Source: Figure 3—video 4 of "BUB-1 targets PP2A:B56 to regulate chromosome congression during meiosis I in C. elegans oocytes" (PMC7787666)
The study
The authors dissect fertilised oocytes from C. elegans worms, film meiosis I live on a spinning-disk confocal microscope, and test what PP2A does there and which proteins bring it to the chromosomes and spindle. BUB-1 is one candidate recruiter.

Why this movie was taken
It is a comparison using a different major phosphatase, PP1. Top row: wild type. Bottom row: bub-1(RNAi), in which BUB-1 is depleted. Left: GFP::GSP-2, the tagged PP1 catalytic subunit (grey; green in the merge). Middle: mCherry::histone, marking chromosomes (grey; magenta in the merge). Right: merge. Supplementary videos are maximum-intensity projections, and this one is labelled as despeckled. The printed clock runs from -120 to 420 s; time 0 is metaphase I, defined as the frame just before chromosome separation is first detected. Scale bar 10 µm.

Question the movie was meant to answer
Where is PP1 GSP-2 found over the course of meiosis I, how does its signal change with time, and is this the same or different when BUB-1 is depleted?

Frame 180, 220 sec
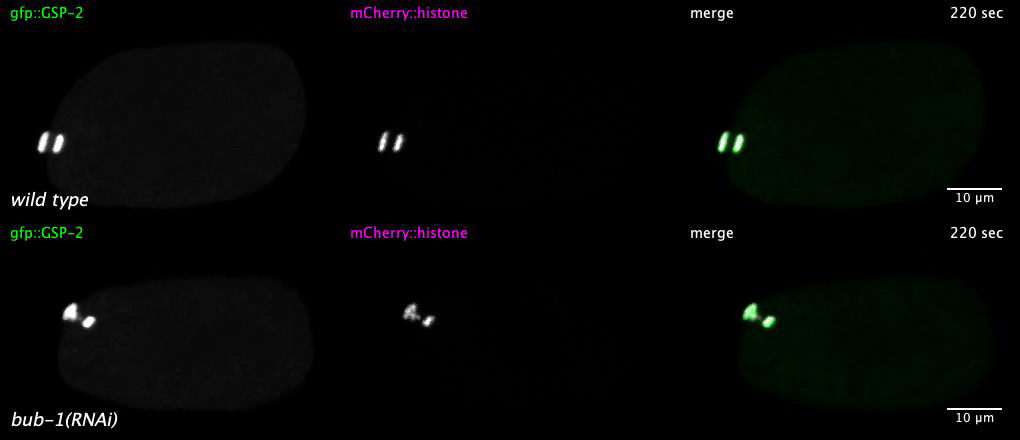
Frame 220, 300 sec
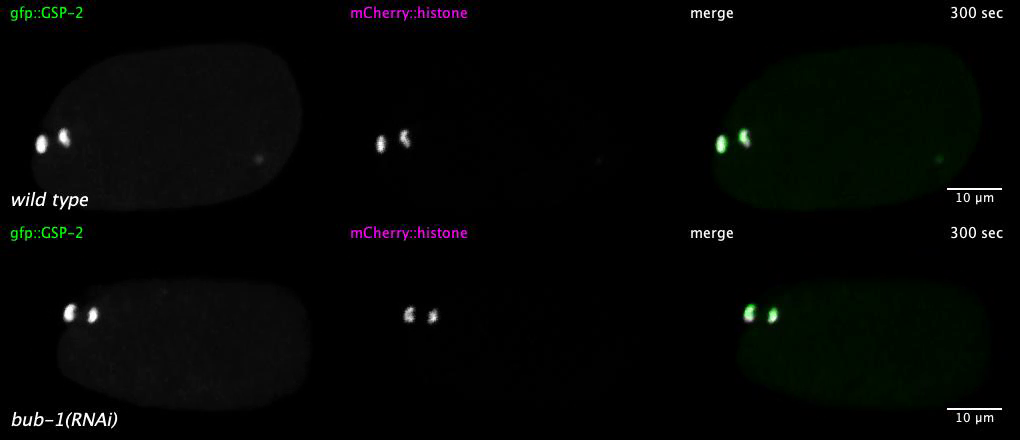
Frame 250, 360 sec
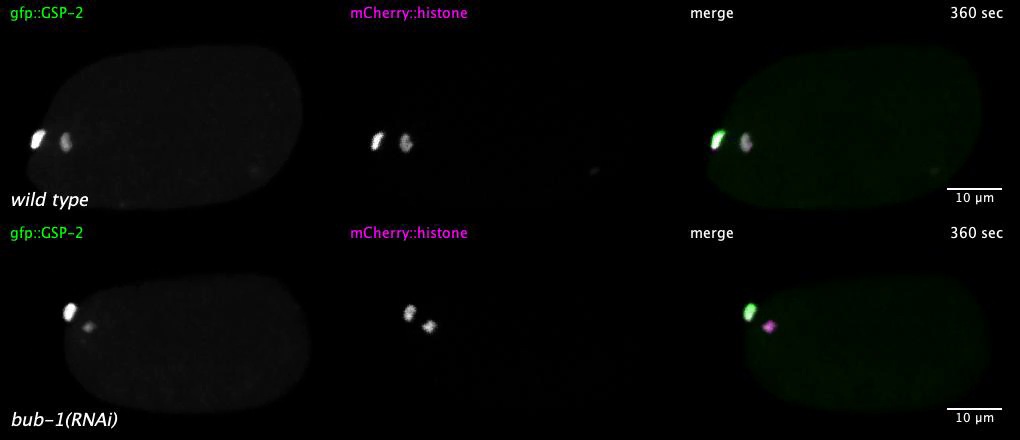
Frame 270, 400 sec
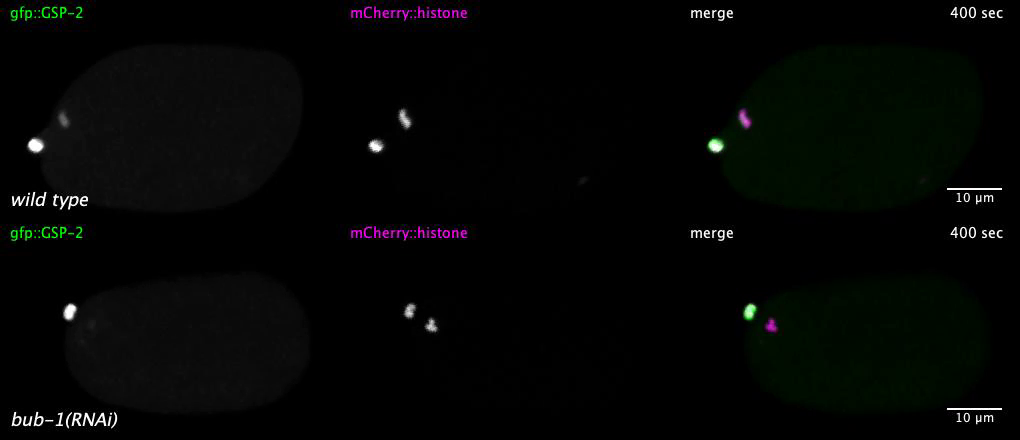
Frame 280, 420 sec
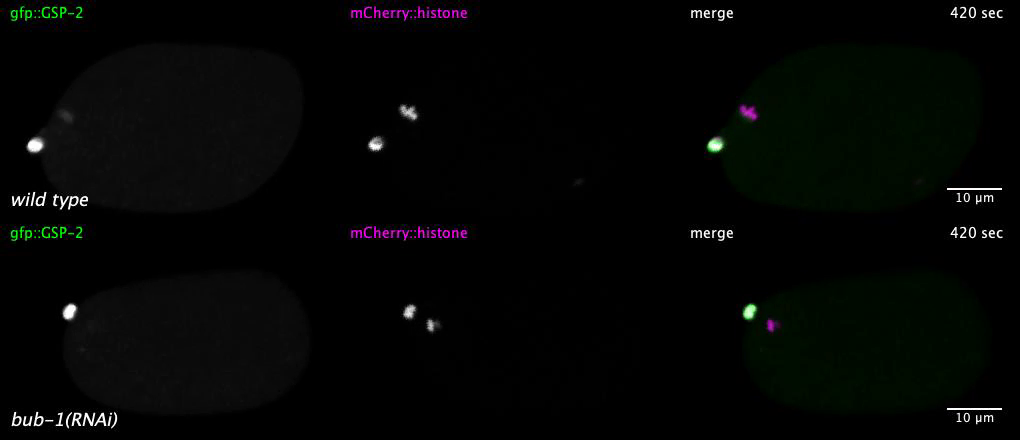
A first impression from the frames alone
Sister sets a few micrometres apart lose or keep PP1 at anaphase exit, and the split begins before a separate polar body is obvious. Frames: the two sets carry similarly bright GSP-2 at 300 s. The inner set then dims from about 320 s in wild type and mostly between 340 and 360 s after BUB-1 depletion, while the cortical set stays near display maximum and histone remains on both. In wild type the dimming starts before the egg cortex visibly draws back from the outer set at 400 s. In the depleted oocyte no clear outward bulge or detached body is seen even at 420 s, yet the same split occurs. A sealed polar body escaping a cytoplasmic change is therefore not shown to come first. Inference: a local Cdk1/phosphatase gradient, cortex-derived protection, an early diffusion barrier at the neck, or a set-specific change could separate the two fates. The background asks about BUB-1 and does not predict inner-outer asymmetry.

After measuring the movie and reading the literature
PP1 leaves egg chromosomes, stays on outer set
In both worm eggs filmed (one normal, one lacking BUB-1), the chromosomes kept by the egg lost most of the phosphatase PP1 within about 100 seconds at the end of the first meiotic division, while the outer set beside the egg surface stayed bright.

No movie here marks the membrane, the contractile ring or Cdk1 together with PP1, so sealing of the polar body before PP1 loss is shown in 0 of 2 oocytes. What follows separates what is seen from that untested cause.

Seen, in 2 of 2 oocytes (one wild type, one BUB-1-depleted): both chromosome sets carry similar PP1 (GFP::GSP-2), within display clipping, until about 300-320 s. Then the egg's set loses it and the outer set stays bright. Normalised to histone, the inner/outer ratio falls from 1.02 at 280 s to 0.12 at 420 s in wild type and from 0.93 to 0.04 in the depleted oocyte (clock corrected with). Histone remains on both sets and cytoplasmic GFP is flat. The paper's rescaled panel shows the same contrast at 360 s. The early wild-type dimming at 300-320 s is shared by histone, so the true start is 340-360 s.

The first reader argued that a sealed polar body is not shown to come first. That caution stands. The claim that the depleted oocyte has no bulge does not: its outer set sits in a notch, at or beyond the fitted outline, from 260 s, before loss. Wild type is mixed: a notch at 240-260 s, but the outer set projects inside the outline at 300-360 s, when loss begins. Five oocytes in three sibling movies show a bud or separate-looking body by 280-320 s, judged by eye; the tubulin movie ends at 270 s without a clear one.

The simplest reading, at about 65%, is that the egg moves towards meiosis II and strips PP1 from the set it can reach, while the budding set is left behind. In one securin oocyte the retained set breaks up at about 400 s while the outer set mostly stays compact. Against this, the depleted oocyte's inner set shows no break-up by 420 s although its PP1 is nearly gone by 380 s. A local gradient across an open neck keeps about 22%.

The paper prints the asymmetry without comment and plots pooled levels that decline before 320 s. My clipped signal cannot show that shared decline. The likeliest earlier PP1 study could not be opened. With one oocyte per condition this is a modest finding. The test is GSP-2 with a membrane marker, unclipped, with extrusion blocked.

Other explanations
1. Open-neck local control (Cdk1/phosphatase gradient or cortical protection before sealing), about 0.22. FOR: no sealing marker; wild-type outer set inside the outline at onset; sets only about 4.5-5 um apart. AGAINST: notch or bud before loss in RNAi and in siblings.
2. Set-specific difference in chromosomes or PP1 docking, about 0.08. AGAINST: ratios 0.93-1.06 up to 300 s in both oocytes, though clipping weakens this equality.
3. Imaging artefact for the whole effect, about 0.05. FOR: wild-type inner histone dims at 300-360 s; outer set clipped. AGAINST: inner histone recovers while GFP falls; cytoplasm flat; the less clipped, rescaled figure panel shows the same contrast at 360 s. Clipping can still hide a partial outer loss.

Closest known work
Nearest opened: PMC7787666 (source), which prints the asymmetry for the same experiment but does not mention or plot it. Left as new: the inner/outer time course and its timing, n = 2 oocytes.
PMC7571700 (passages opened): furrows pinch outer chromosomes into the polar body in control oocytes (clear in 9/16, less clear in 6/16); no PP1 in the passages read.
PMC11222656 (passages opened): Ran-GEF strong on anaphase chromosomes, faint at metaphase II; no inner/outer comparison in those passages.
PMC10156168 (passages opened): PLK-1 on late-anaphase chromosomes; no split mentioned in those passages.
PMC10329006 (passages opened): chromosome tracking, 100% first polar bodies; no PP1 result found.
Hattersley 2016, cited by the source for PP1 in kinetochore cups, could not be opened (guessed id not in the collection), so it may already show this.

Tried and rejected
Bleaching: rejected (cytoplasm flat). Depth/focus: accepted for wild-type dimming at 300-320 s, rejected for the later loss. Clipping as the cause: rejected with the rescaled figure, but clipping hides any shared early loss: Fig. 3-supp 3B falls before 320 s, whereas my clipped signal does not. Repeated frames: steady 20 s cadence. Channel offset in the a check picture was my crop (x=335, not 340). Segmentation caught a text label: RNAi inner depth and wild-type outer shapes were discarded; RNAi outer depth is usable (marker on the set in the picture). Fig. 3-video 3 labels both rows "wild type", so genotype not relied on. Bud timing in siblings is by eye, without a measured outline.

